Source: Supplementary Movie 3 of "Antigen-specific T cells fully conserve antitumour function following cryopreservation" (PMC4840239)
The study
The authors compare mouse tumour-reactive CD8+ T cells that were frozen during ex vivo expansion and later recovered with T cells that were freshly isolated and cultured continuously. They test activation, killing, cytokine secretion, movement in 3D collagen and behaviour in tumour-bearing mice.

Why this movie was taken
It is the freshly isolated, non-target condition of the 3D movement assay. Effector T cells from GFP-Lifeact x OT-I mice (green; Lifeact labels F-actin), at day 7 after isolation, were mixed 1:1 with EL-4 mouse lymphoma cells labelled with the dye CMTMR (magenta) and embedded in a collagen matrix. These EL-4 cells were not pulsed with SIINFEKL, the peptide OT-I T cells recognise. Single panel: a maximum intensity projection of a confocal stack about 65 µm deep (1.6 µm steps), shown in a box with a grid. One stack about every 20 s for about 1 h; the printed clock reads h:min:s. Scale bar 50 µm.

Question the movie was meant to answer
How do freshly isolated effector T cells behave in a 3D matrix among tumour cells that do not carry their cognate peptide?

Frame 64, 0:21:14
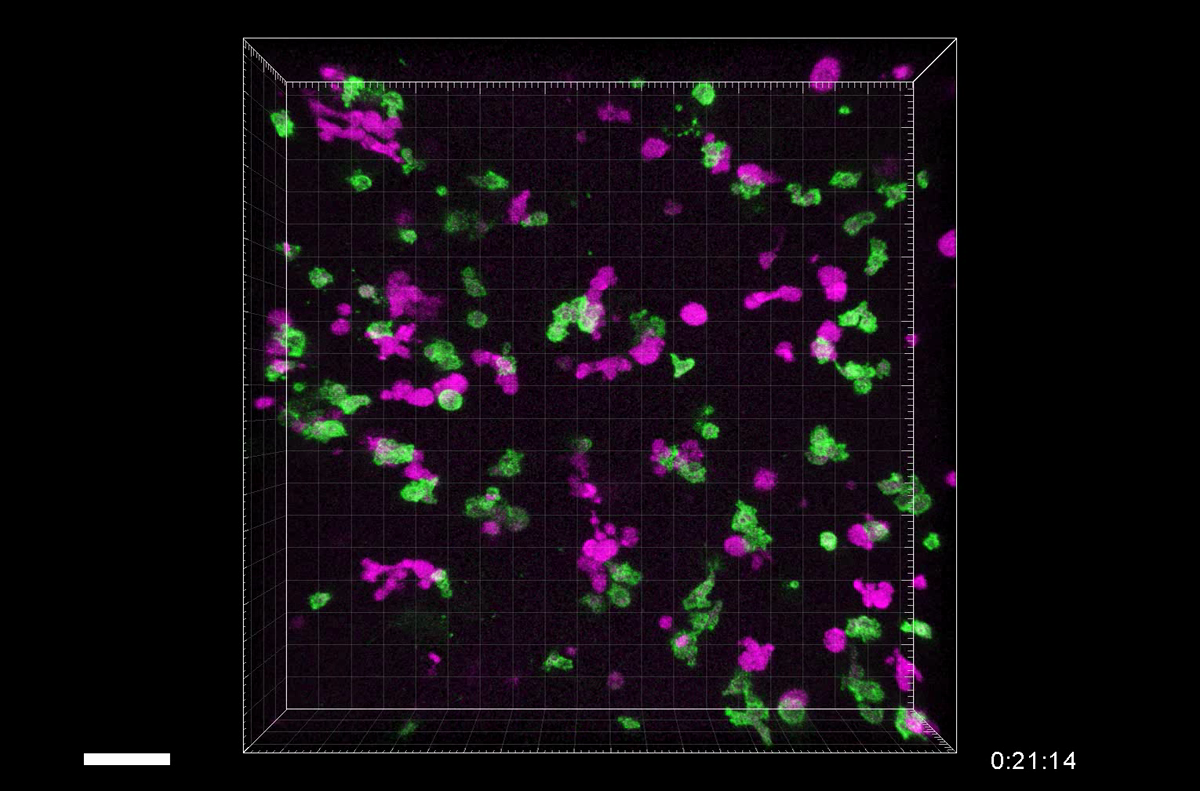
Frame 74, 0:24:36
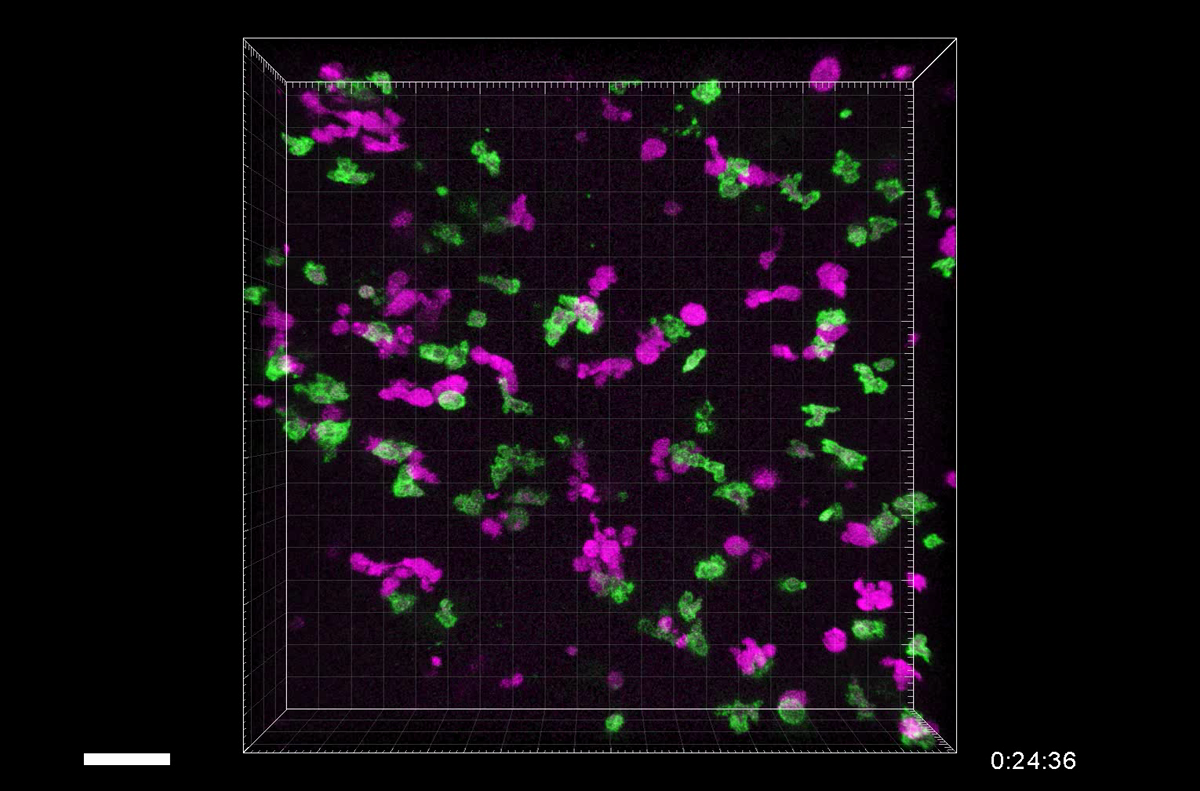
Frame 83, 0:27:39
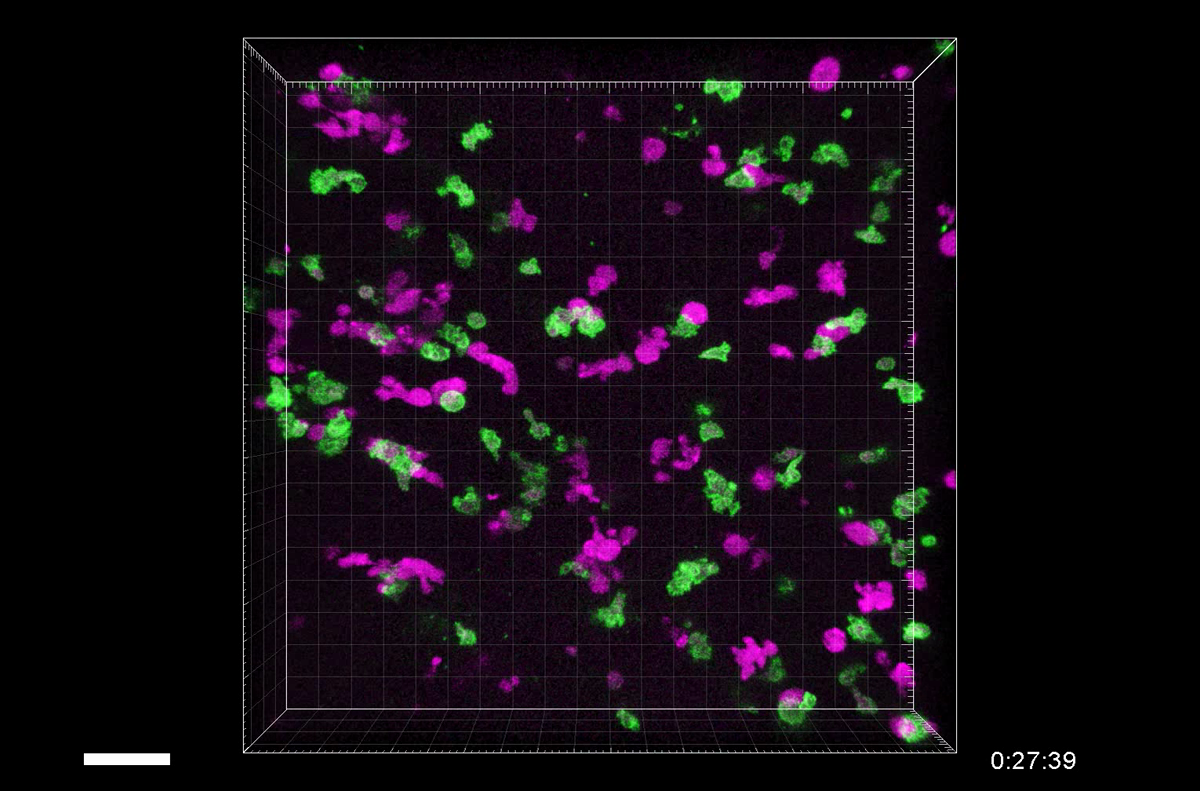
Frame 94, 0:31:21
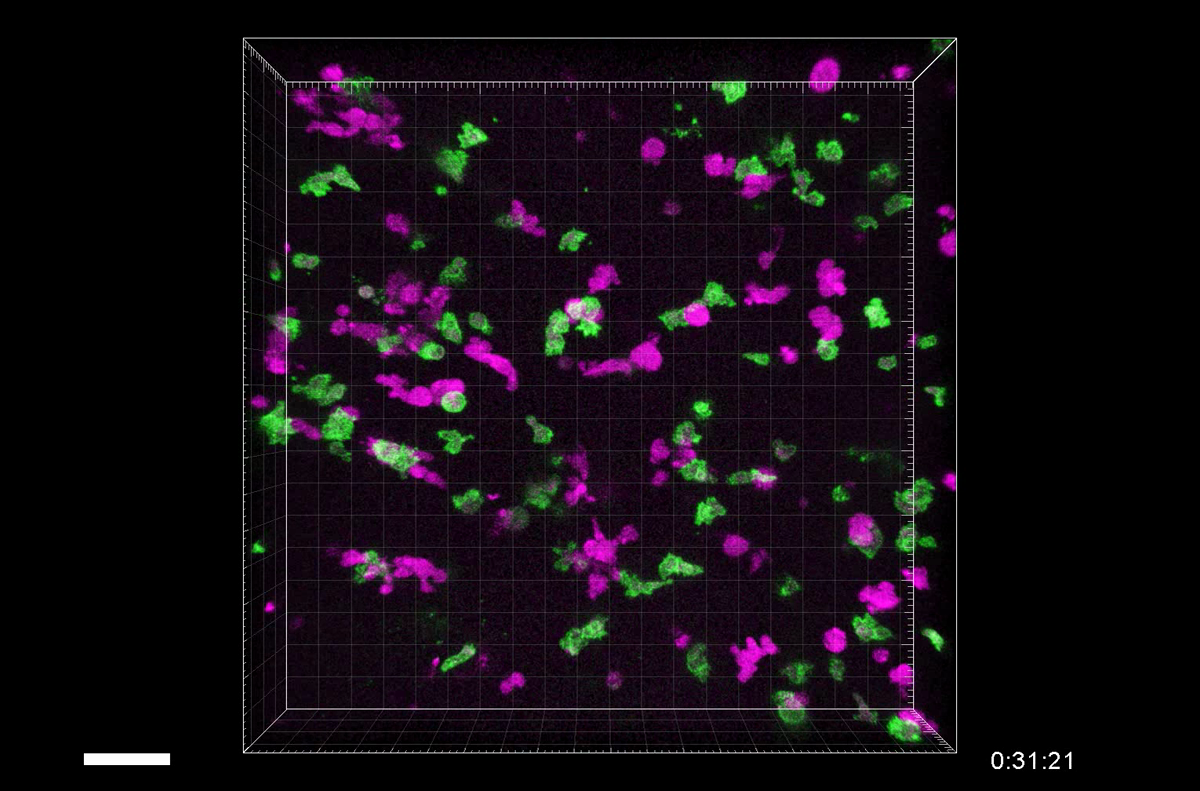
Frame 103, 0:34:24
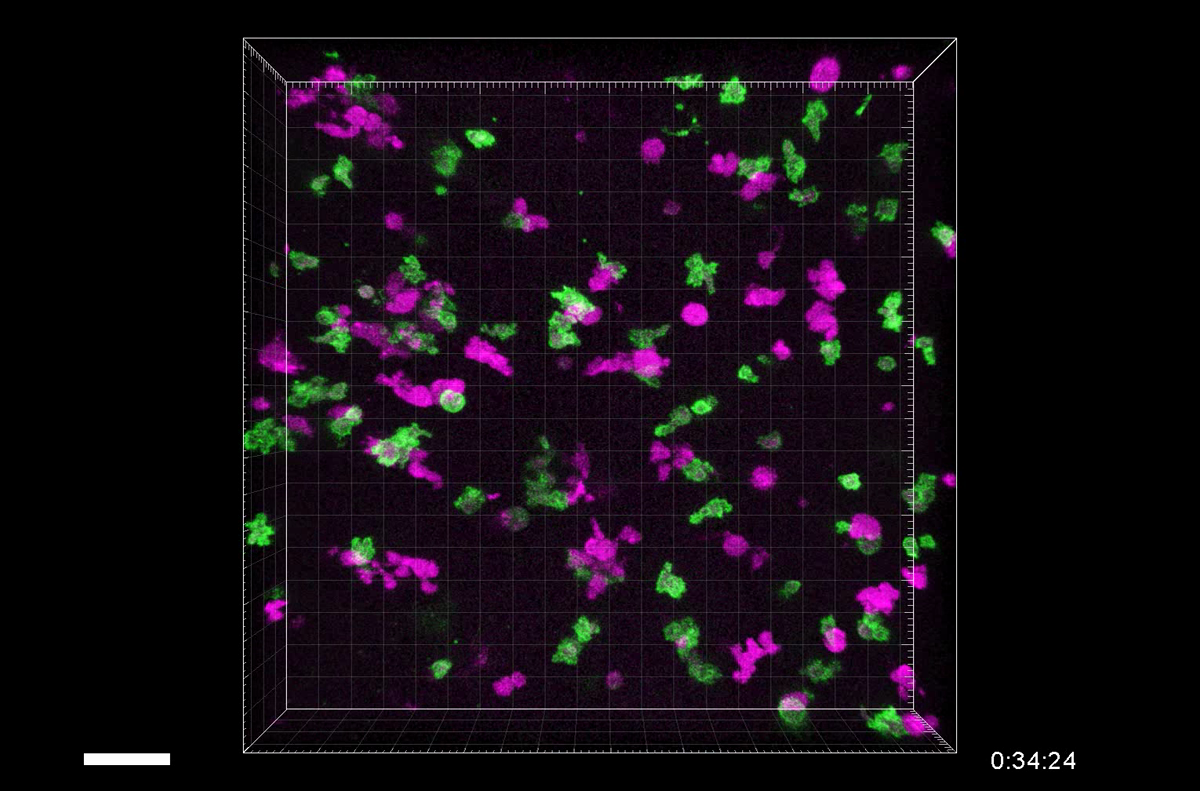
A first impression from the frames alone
A repeatedly visited unpulsed EL-4 cell seems to lose projected dye area and end as two small bodies. Seen: around frame 57 this EL-4 cell is a broad, shell-like body. By frames 82-83 its lobes surround a dark gap. T cells keep overlapping it until about frame 128. From about frame 133 to the end only a small round body and a narrow elongated one remain, together clearly smaller in projection. The notes judged each visit separately as 'no clear killing', and this slow change appears only across the hour. Established: in other work several sublethal cytotoxic hits can add up to death. Inference: it could be low-level killing without cognate peptide, spontaneous EL-4 death, two overlapping cells of which one left, or lobes moving out of the imaged depth. The nearby dim round EL-4 cell brightens over the same period, so uniform dye bleaching is unlikely.

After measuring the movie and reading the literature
Shrinking tumour cell may have left the view
At one site a patch of tumour-cell dye that T cells had repeatedly overlapped was lost while a neighbouring body stayed, which looks more like one of two tumour cells moving out of the imaged depth than like killing, although depth and death were not measured.

The tests that would decide this, dye volume in the original z-stacks and a death reporter, cannot be run on a projection. Edge blur, the nearest substitute, did not support a move out of focus, and a test for a sudden depth shift was inconclusive. The reading below is therefore the likelier one, not a proven one, and rests on one site.

The first reader saw an unpulsed EL-4 cell, repeatedly visited by T cells, lose projected dye. The loss is real in the projection: the site falls from 1302 px at frame 85 to 687 px at frame 133. Total magenta rose over the hour and stationary objects hardly shifted, so bleaching and lateral drift are unlikely.

What is lost looks like one of two bodies. They are separate by eye at frames 32-46 and 82-86. The left one is nearly steady, with some decline in a tighter mask. The right, lobed one falls from 761 px at frame 83 to 361 at 130 and about 125 at 134. An earlier dip at frames 64-76 is mostly T-cell cover and reverses. Before the end, one lobe position dims as another brightens, and no cluster of fragments remains. A lymphoma cell crawling out of the imaged depth would look like this; that direction of movement is inferred.

Other EL-4 cells change similarly, but the controls are imperfect. Of three fading cells I viewed, one shrank without visible T-cell cover but did not vanish, one faded beside a growing body with a T cell near, and one vanished after a dim T cell crossed it, a crossing that my overlap score missed. Across movies, 45 of 265 unpulsed and 20 of 321 pulsed tracks faded; peptide did not raise fading. These counts include merges, and I did not show that killed cells lose dye.

Against my reading: the last loss coincides with a T cell leaving, mean dye intensity fell, a faint streak that could be debris persists, and a neighbouring cell brightened briefly at the same moment without explanation.

The source paper plots about 2% killing of unpulsed cells in 3D and follows no single EL-4 cell. Additive sublethal hits are known, but that abstract calls lymphoma killing binary. Overlap in projection does not prove contact. I put departure from the imaged depth at about 60%, death at about 12% and T-cell killing at 4%, and rate the finding as a probable projection effect of low interest.

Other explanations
1. Lobe retraction or merging into the left or lower body, or one cell with several lobes: about 17%. For: the upper lobe adjoins the left body at frames 110-131. Against: left and lower bodies do not gain matching dye, though a projection can hide dye stacked in depth.
2. Death of the right cell with dye loss: about 12%, killing by T cells about 4%. For: several T-cell overlaps up to about frame 140, stepwise loss, falling mean intensity, and a faint persistent streak at x 713, y 471 that could be debris. Against: no fragment cluster; no excess fading with peptide (20 of 321 pulsed tracks against 45 of 265 unpulsed); about 2% cytotoxic index for unpulsed cells in 3D over 6 h, one point per T-cell type. The fading comparison is weak because I did not show that killed cells lose dye.
3. Carried off by, or hidden under, a T cell: about 5%. For: magenta at a T cell's edge at frames 127-128 and the loss as that cell leaves. Against: the departing T cell shows only bleed-through-like signal by eye.
4. Bleaching, lateral drift, display scaling: unlikely. A local or axial sample shift remains possible, about 6%: the neighbouring round cell jumps from 589 to 927 in integrated signal between frames 127 and 133 and is back to 639 by 145, at the very time of the final loss, and I could not explain this.

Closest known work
Nearest opened: PMC4840239 (source): same assay; near-zero killing of unpulsed EL-4 on average; single EL-4 cells not followed.
PMC7669268 (passages read): same group, unpulsed EL-4 as non-cognate control with OT-I T cells in collagen; the passages returned do not describe single EL-4 loss.
PMC8410835 (abstract seen; text opened by keyword in a check with no match, so not read in full): sublethal hits by serial T cells add up to death. Same: serial visits. Different: damage is measured there and not here, and its abstract says killing of B lymphoma cells is binary.
PMC10518253 (abstract only): NKG2D-dependent killing of MHC-I-negative tumour cells; not tested here.
Left as new: nothing established, only one unexplained loss event.

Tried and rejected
Edge sharpness as a defocus test: hardly changed, so it does not support leaving focus. Zoom fit for axial stage drift: none seen, but few objects. Per-object test for a sudden z-shift: too few objects, inconclusive. T-overlap score: misses dim T cells (0.00 for a cell that a T cell crossed), so low overlap does not prove no contact. Of the printed fading tracks with mean overlap at most 0.10, 8 of 11 were in the main movie and 11 of 14 in Movie 1, where 20 further tracks were not printed. Small-round-body count as a death marker: 0.28-0.37 of objects in pulsed Movie 4 but 0.08-0.19 in pulsed Movie 2, overlapping the unpulsed movies (0.08-0.19), so not validated. No death event was validated as a positive control. Literature search on z-exit artefacts: nothing relevant.

